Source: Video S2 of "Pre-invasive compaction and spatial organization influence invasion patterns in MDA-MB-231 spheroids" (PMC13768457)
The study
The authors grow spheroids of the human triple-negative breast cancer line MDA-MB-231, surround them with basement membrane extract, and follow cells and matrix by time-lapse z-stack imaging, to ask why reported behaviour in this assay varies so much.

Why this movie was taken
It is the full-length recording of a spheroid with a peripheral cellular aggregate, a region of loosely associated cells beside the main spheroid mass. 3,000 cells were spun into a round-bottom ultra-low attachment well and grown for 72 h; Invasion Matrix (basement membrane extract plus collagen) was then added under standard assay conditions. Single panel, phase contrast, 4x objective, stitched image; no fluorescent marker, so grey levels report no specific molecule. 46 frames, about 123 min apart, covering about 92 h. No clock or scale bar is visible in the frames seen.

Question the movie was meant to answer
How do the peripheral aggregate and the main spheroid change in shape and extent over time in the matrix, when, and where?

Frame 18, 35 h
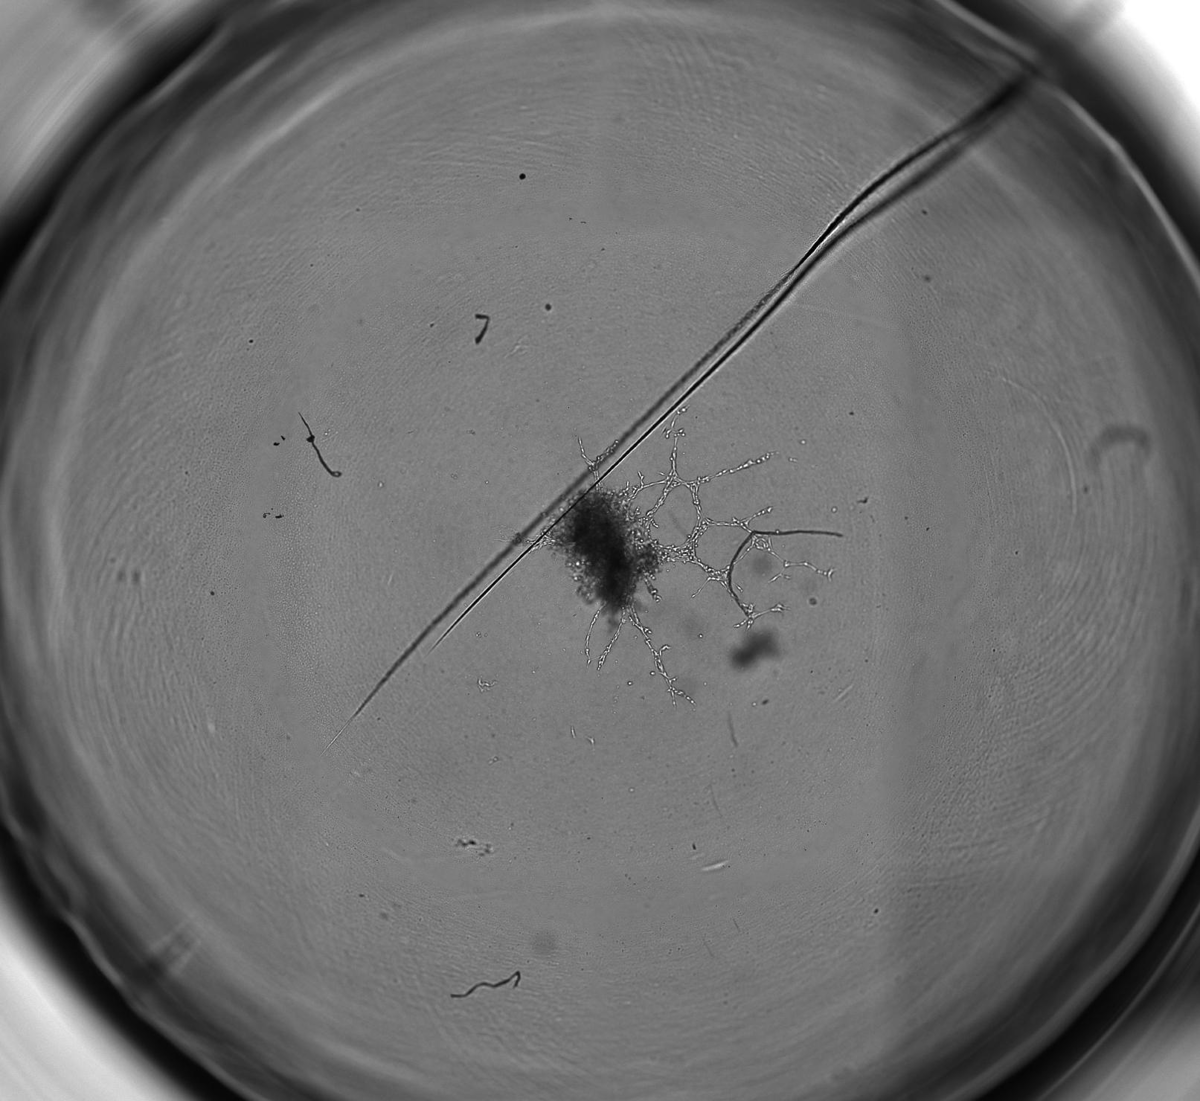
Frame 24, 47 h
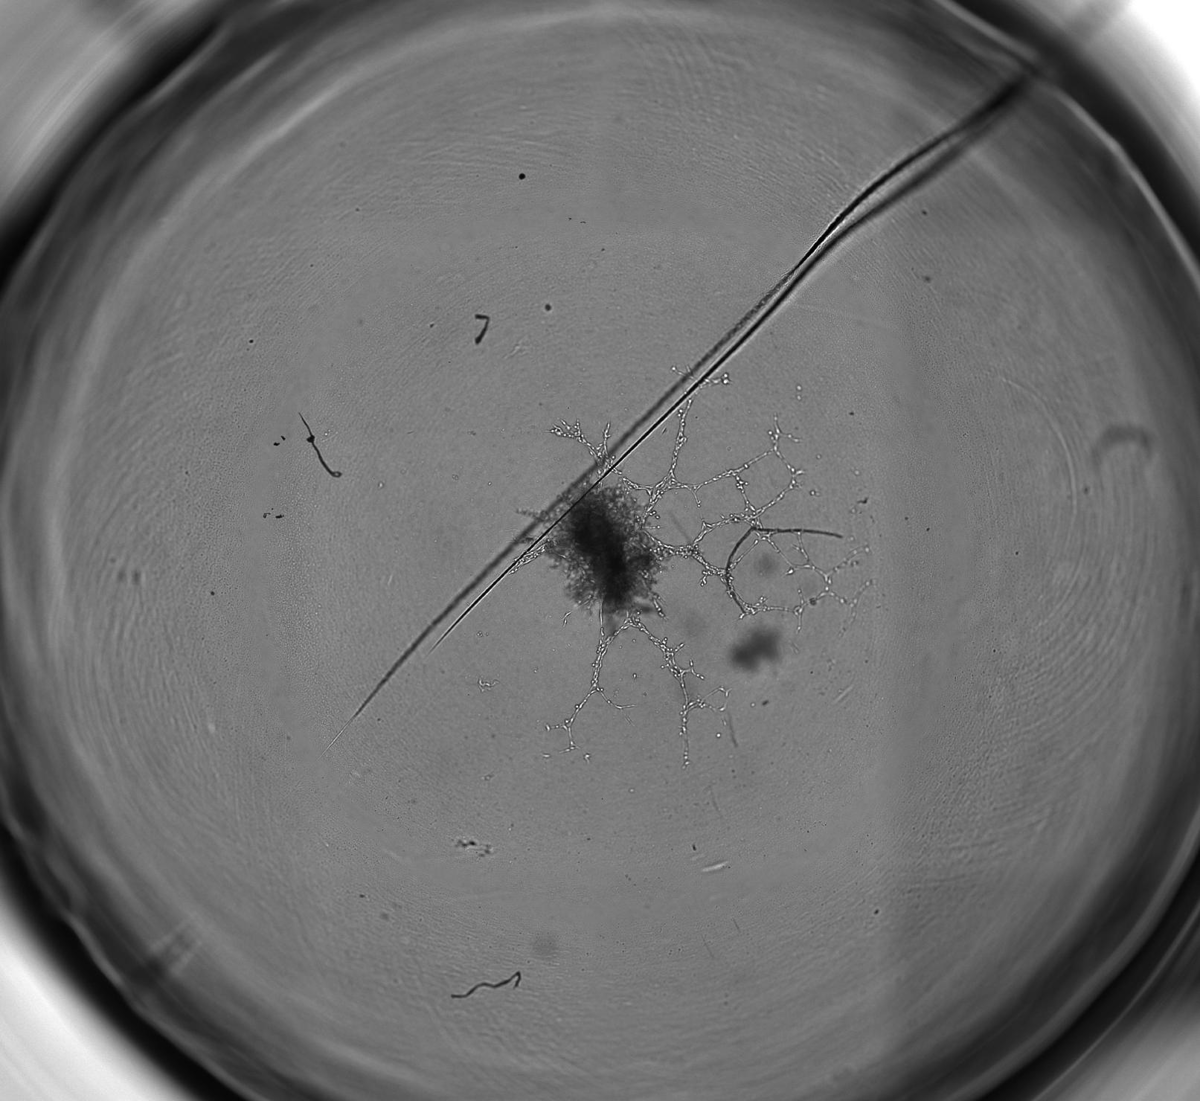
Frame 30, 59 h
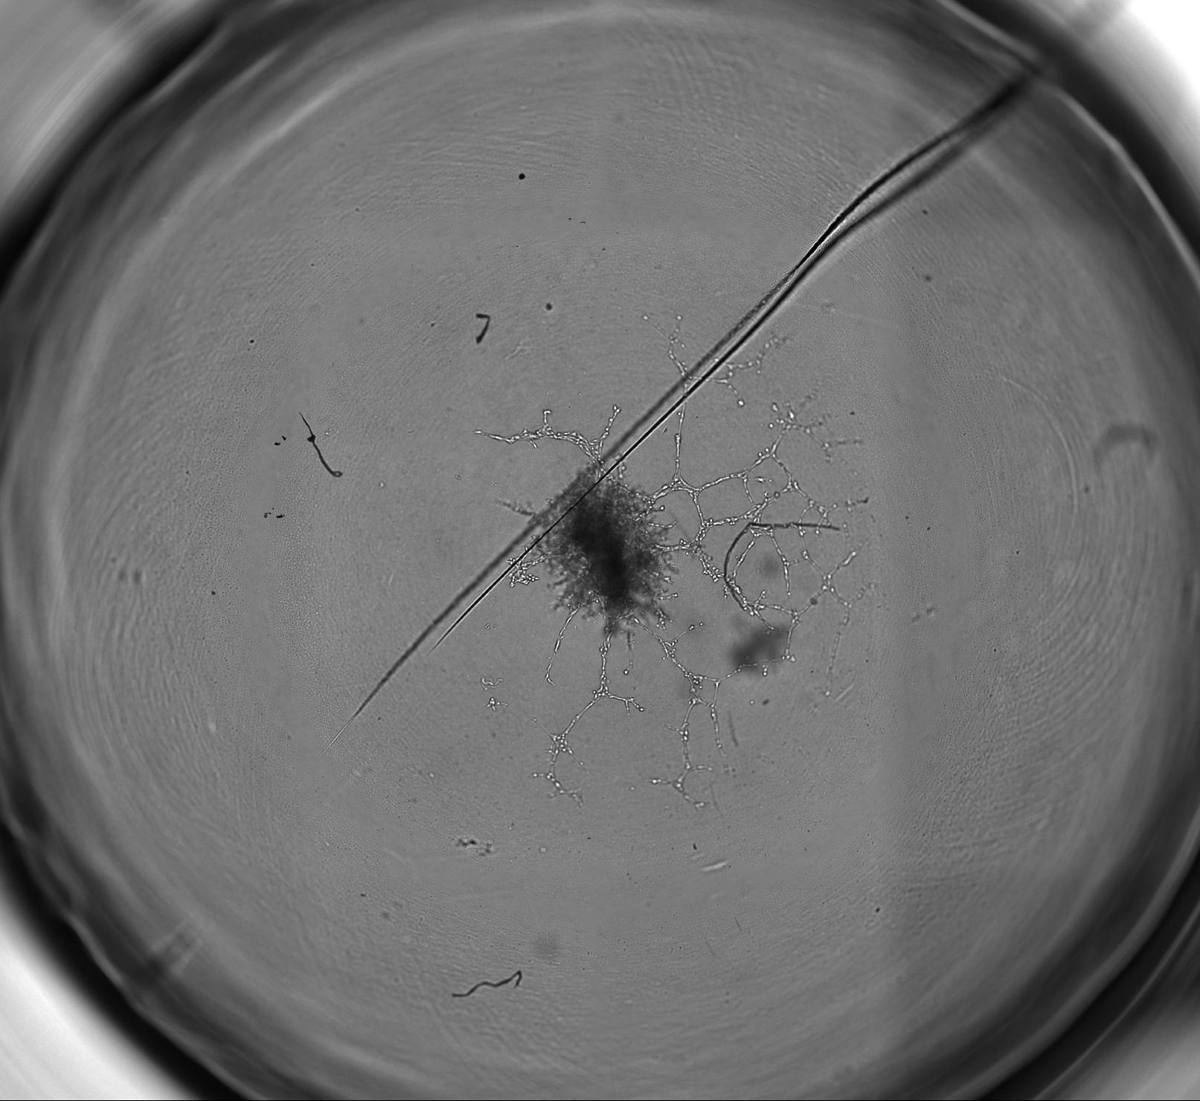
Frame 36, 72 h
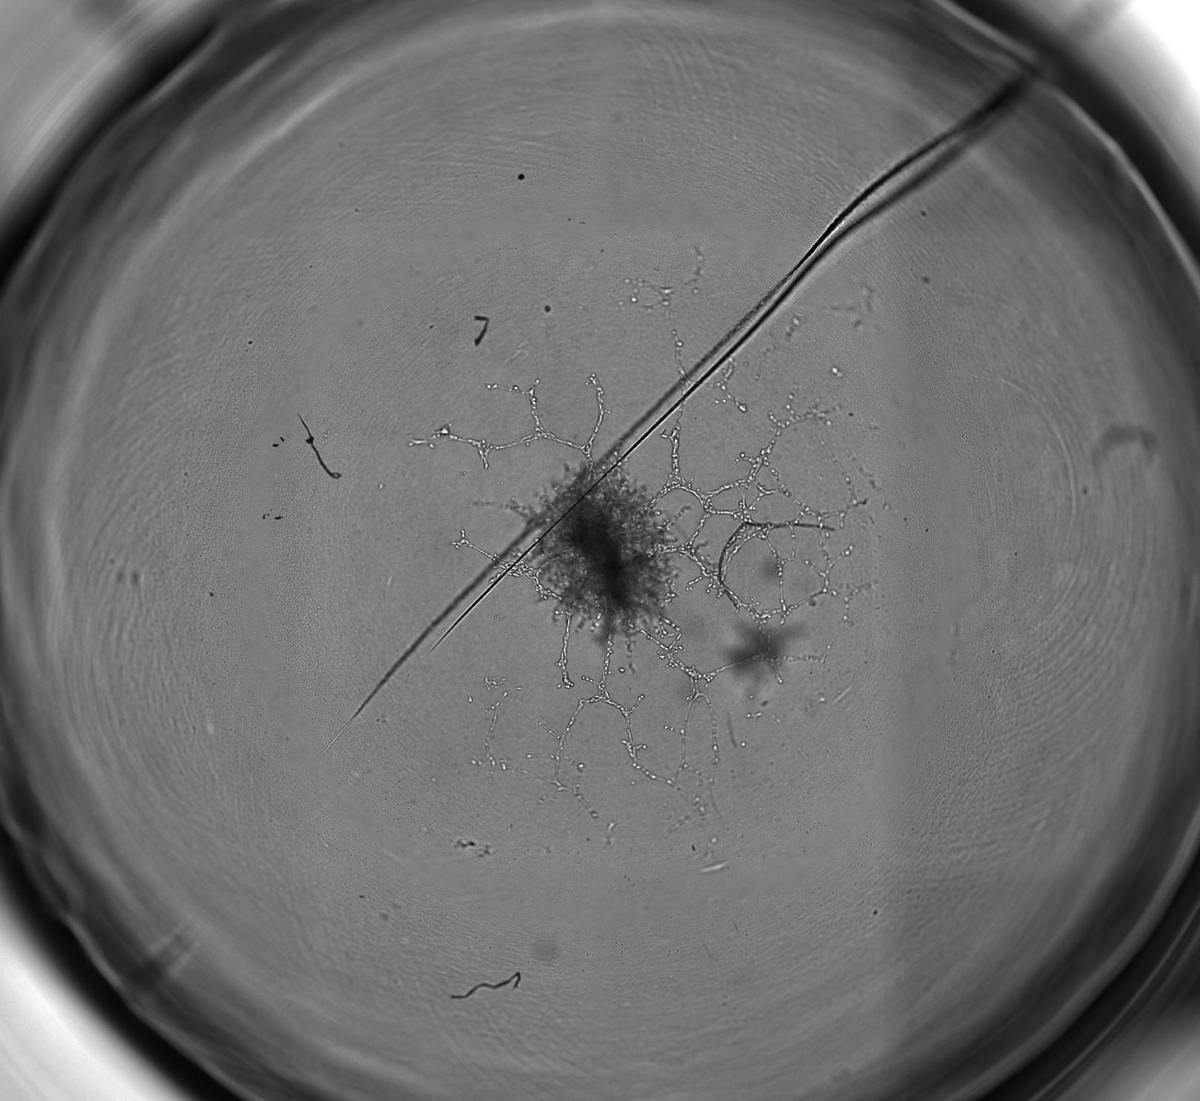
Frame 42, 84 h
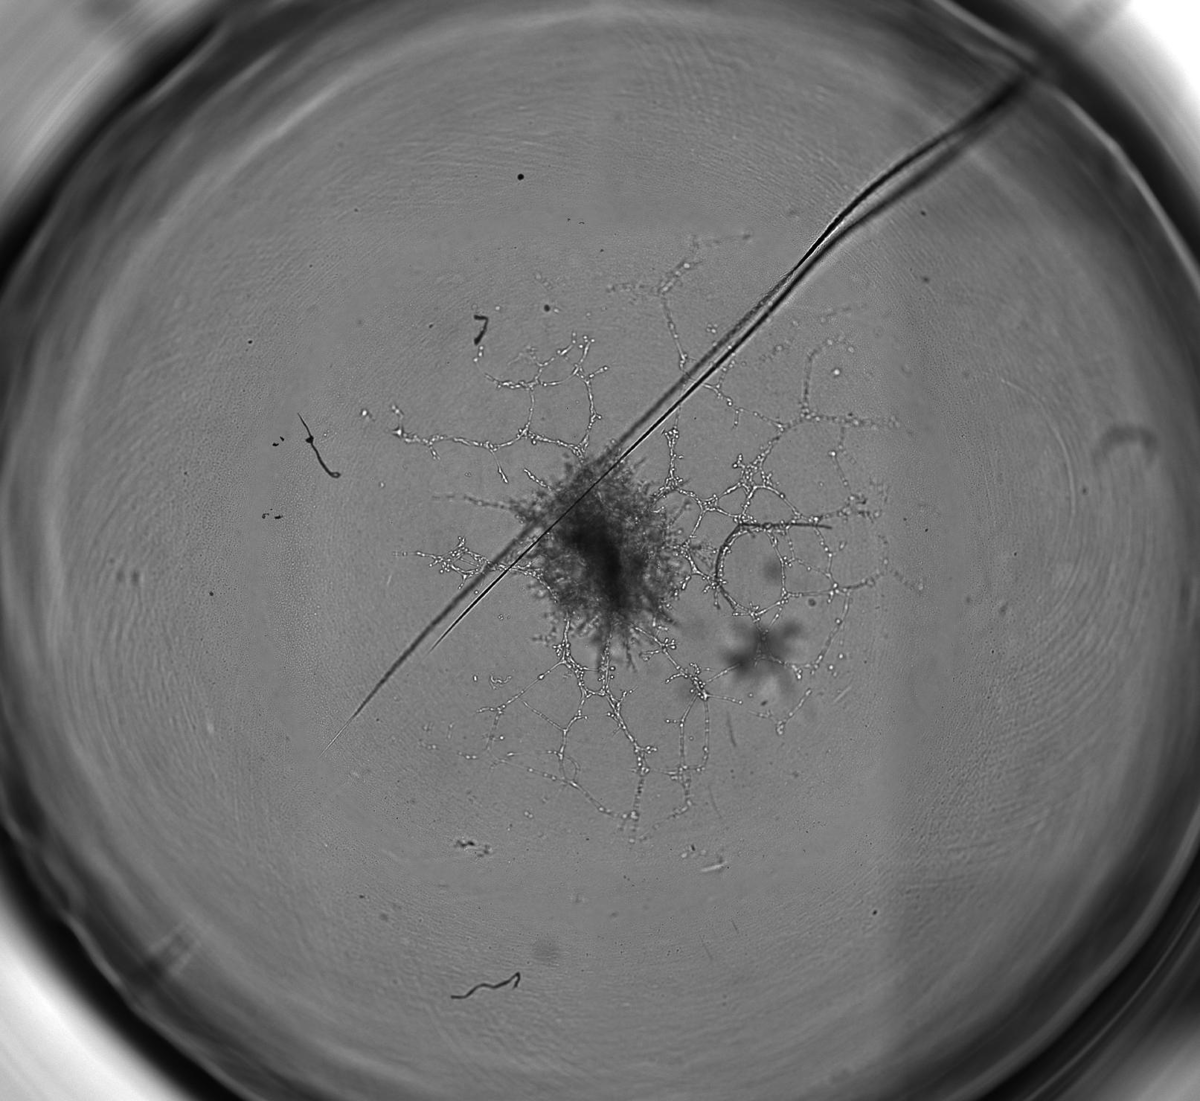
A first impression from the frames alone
A separate clump starts invading tens of hours late, after chains from the aggregate have arrived beside it. Seen: the clump is a smooth two-lobed body through the first day. The aggregate's chains reach the nearby fibre end by about 20-25 h. The clump's outline becomes irregular at roughly 35-49 h, chains pass along its edge at 55-59 h, and thick arms make it star-shaped from about 67-72 h. The notes recognise it as probably living but do not explain the delay. It shares the well and medium, yet lags the aggregate by more than a day. Inference: arriving cells may activate it through proteases, soluble signals or tension along fibres. Alternatives are that it lies in a stiffer, looser or poorly gelled layer, that blur hides early thin processes, or that colonising cells from the chains form the arms.

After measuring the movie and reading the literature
Separate cell clump enlarges before chains reach it
An out-of-focus clump beside a breast-cancer spheroid sprouts obvious arms only after two days, but it was already enlarging before cell chains overlapped it in the image (2 of 2 clumps filmed over time), so the arriving chains are not needed to explain its start, although what sets its timing was not tested.

A dark, blurred, two-lobed clump lies beyond the loose aggregate. The first reader saw it remain smooth for a day and become star-shaped after chains of cells had come beside it, and asked whether those cells activate it. What would settle the cause is missing: focal planes of this clump, its true contact with the chains, and a clump filmed without a main spheroid.

The sequence of shapes is real. Chains extend from the aggregate by 10 h, reach the fibre end by about 23 h, come within a few pixels of the clump's outline near 35 h and overlap it in projection from 55 h. Its outline loses solidity after about 50 h.

It was not waiting, however. Its area is up 10% by 20.5 h and 25% by 28.7 h at four thresholds. In MOESM10, the only other time course with such a clump among those opened, enlargement also begins by 18-23 h, while a chain overlies it only from about 45 h. Growth before overlap is therefore 2 of 2. Arms after overlap are 1 of 2, since that second clump stays rounded. Here, the side facing the fibre end is among the weaker growers.

The delay also depends on the comparison. In this well the clump trails the dense main spheroid by only 3-5 h across twelve threshold pairs. I first took that as a rule, and it is not one: in MOESM10 the clump lags its core by 27-42 h and ends proportionately smaller. Synchrony is 1 of 2 wells. Other results also pull against me. The clump here grows fastest at 45-65 h, when chains are beside or across it, and the crossing chains prevent a clean measurement. At one threshold the core starts clearly earlier. Blurring the core shifted most detected onsets by a few hours and one by 14 h, so some early processes may be hidden.

In the MOESM6 endpoint stack an arm-bearing clump stays blurred in all ten planes while chains move through focus, so image overlap need not mean touch.

The source paper's text does not mention these clumps, though its figure images could not be opened. It reports loose aggregates sprouting at about 4 h and compact cores some 10 h later, and long lags are ordinary in other spheroids (PMC11665421).

I conclude, at about 60%, that the clump is a small compact body starting by itself after an ordinary lag. Activation or later acceleration by chains is unsupported but not excluded.

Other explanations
1. Chains activate or accelerate the clump (contact, proteases, fibre tension), about 0.12. For: acceleration near 24 h when chains reach the fibre end; faster growth at 45-65 h, but confounded by crossing chains. Against: enlargement before overlap in 2 of 2; fibre-facing side grows little; in MOESM10 the slope falls to 2.5-4.6e-3 after overlap and no star forms (1 of 1), although the bright chain may mask area there. Overlap is projected; true contact unknown.
2. Soluble or well-wide cue, about 0.10. For: same-well synchrony. Against: the clump and core are not synchronous in MOESM10. No isolated clump was filmed.
3. Arms made by colonising chain cells, about 0.05. For: chains cross after 55 h. Against: first irregularity precedes overlap; arms are blurred where chains are sharp.
4. Local gel layer or depth, about 0.08. For: the clumps are out of focus and the two behave differently later. Not testable.
5. Blur hides early thin processes: a possible contributor. Blurring the core moved most onsets a few hours, up to 14 h; single-cell processes could still be missed.

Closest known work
PMC13768457 (source; opened) is nearest: same well, with loose-first and compact-later invasion. Left as new: only the timing of the separate clump, in 2 wells, descriptive.
PMC11665421 (opened, onset passages): A549 and MV3 spheroids show onset (+10% effective radius) from about 3 to 57 h by cell line and matrix, so a long lag is ordinary. Differs: other cells and gels, no neighbouring clump. By that criterion (area x1.21) this clump starts between 20.5 and 28.7 h.
Not opened, abstracts only: PMC3382645 (smooth muscle cells displace collagen at distance) and PMC13738475 (force oscillations propagating between neighbouring cells).
Seven searches showed no paper in which one spheroid's chains trigger another's invasion; the search covers titles and abstracts only.

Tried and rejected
First conclusion, that such clumps follow the core's schedule: narrowed to this well after MOESM10 gave a 27-42 h lag. Absolute-threshold segmentation without line removal: web chains inflated area, so grey opening was used. Three fainter blobs as non-contact controls: unstable segmentation, unusable. Scale-bar detection failed, so distances are in pixels. Depth from blur not attempted; no z-stack of this well. One script returned nothing and was rerun. The correlation of log areas (0.997) is trend-dominated and is not used as evidence.

